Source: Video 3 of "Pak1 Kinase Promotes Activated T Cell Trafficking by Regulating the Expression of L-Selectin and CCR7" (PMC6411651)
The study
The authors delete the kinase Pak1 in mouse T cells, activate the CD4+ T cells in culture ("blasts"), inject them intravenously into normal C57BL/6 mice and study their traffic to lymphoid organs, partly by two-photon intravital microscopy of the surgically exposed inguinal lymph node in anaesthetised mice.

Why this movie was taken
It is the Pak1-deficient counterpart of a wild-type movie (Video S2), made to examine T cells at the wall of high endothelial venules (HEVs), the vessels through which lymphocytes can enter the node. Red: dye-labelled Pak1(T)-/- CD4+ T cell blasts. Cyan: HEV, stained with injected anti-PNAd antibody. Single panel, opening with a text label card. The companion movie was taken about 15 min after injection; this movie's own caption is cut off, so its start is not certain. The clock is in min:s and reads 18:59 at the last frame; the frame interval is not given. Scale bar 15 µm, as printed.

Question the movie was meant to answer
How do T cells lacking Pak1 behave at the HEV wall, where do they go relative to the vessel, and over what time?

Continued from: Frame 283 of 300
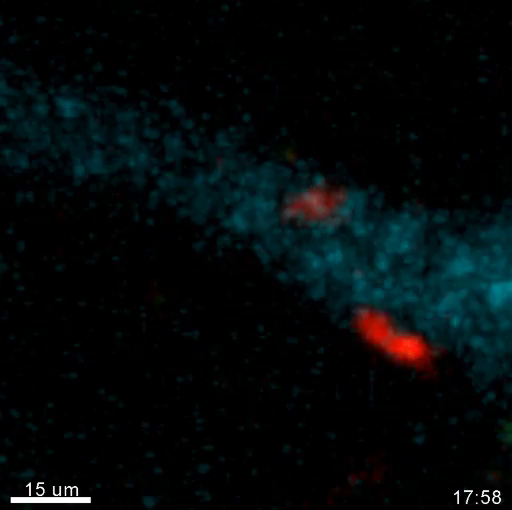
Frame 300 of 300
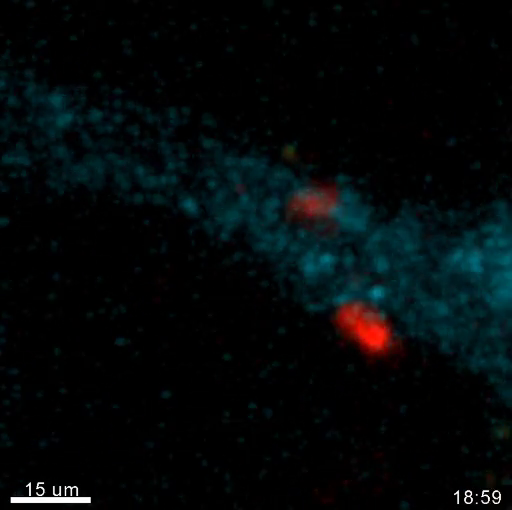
The first Pak1-deficient T cell completes its reversed step, releasing its rear and drawing it into the new front. By 18:08 the front lobe has thickened and the rear tapers; the waist then disappears, and by 18:37 the cell is a smooth oval. It shortens from about 17 to 12-13 µm by 18:59, probably through actomyosin contraction and adhesion release. Its centre gains about 5 µm in a minute, mostly before 18:37, with little vessel drift.

The second cell briefly extends along the opposite wall around 18:37-18:48, then regathers with no net travel. The centres are now about 26 µm apart.

About 11.5 minutes after the first cell arrived, both remain at the venule: the first has searched its outer side in both directions, the second is anchored across from it. These cells arrest, polarise, crawl and turn without Pak1, and the first lies about 4 µm outside the blood-vessel label (Video S1), so it has very probably crossed the endothelium; the second has not been shown to. Neither enters the parenchyma. This stay is not unusually long, because naive T cells often crawl 50 µm or more around an HEV before leaving (PMC9715433), roughly 10 min at their mean speed, and in the wild-type companion (Video S2) some cells also stay at the venule. Two cells cannot establish a defect.

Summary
High endothelial venules recruit blood lymphocytes: PNAd binds L-selectin for rolling, and, in work on naive T cells, chemokine-activated LFA-1 then arrests them before crawling and crossing. They next crawl in a narrow channel between endothelium and reticular-cell sheath before entering the tissue (PMC9715433). Here the venule is normal and only the tracked T cells lack Pak1.

At 7:21 flow delivers one Pak1-deficient cell, which is arrested by 7:29. A second appears beside it at 7:47 and also holds. Until about 10 min both mostly change shape in place. The first polarises by 10:14 while passing the edge of the vessel, and by 12:30 most of its body is outside. The pair separates by 11:51. The second moves across the venule, reaching the opposite wall by about 14:00, and stays there. The first crawls along the outside of the PNAd stain by extending its front and retracting its rear, reaching 8-9 µm per minute near 15:48. It pauses, repolarises from 16:31 and travels back, and is compact again at 18:59. Actin protrusion, actomyosin contraction and integrin turnover probably drive this, but none was labelled.

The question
The movie answers partly. Two Pak1-deficient cells arrest, polarise, crawl and, in one case, reverse, and both remain at the venule to the end, over 11 minutes after the first arrived (frames 106-300). The first moves from inside the vessel to about 1 µm outside the blood-vessel label by 10:50 (frame 164; label seen in Video S1, the wider recording of this venule) and nearly 4 µm outside by 12:30 (frame 194). It has therefore very probably crossed the endothelium within about 5 minutes, then followed the wall both ways without entering the parenchyma (frames 208, 250, 300). The second moves to the opposite wall and stays (frames 194-300); depth is unresolved, so its crossing is unproven.

In the wild-type companion (Video S2) one cell holds at its venule from about 8:00, pulls away by about 16:30 and stretches to over 20 µm with a tail toward the vessel, while two later cells are still at the venule at 18:59. Retention around the HEV is thus seen in both genotypes. The first Pak1-deficient cell differs from that one wild-type cell in not leaving, but so few cells, on different venules, cannot show that Pak1 loss causes it.

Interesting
1. The first cell reverses along the outside of the venule (16:31-18:37) instead of turning into the tissue. Confinement in the perivascular channel, where naive T cells search for a few exit sites (PMC9715433), is the likely reason. The reversal is clear, the confinement moderately likely. Label basement membrane and reticular cells, and compare turning and exit rates with co-transferred wild-type cells.

2. The cells touch, then part through a thinning link (about 9:56-11:51). The second may have been stopped by the first, or both may have used a favoured crossing site; such hot spots are known (PMC9715433). Apparent contact is fairly certain, its role a guess. Map where many cells arrest and cross against ICAM-1 and CCL21, and test whether sites cluster beyond chance.

3. The second cell dims to about half and spreads from 11:58, relocates, then partly regains compactness. It may flatten while crawling around the luminal surface, or pass above or below the lumen at another depth. Relocation is fairly sure, its surface uncertain. Image full z-stacks with a plasma tracer and a membrane or F-actin reporter, and test LFA-1 blockade.

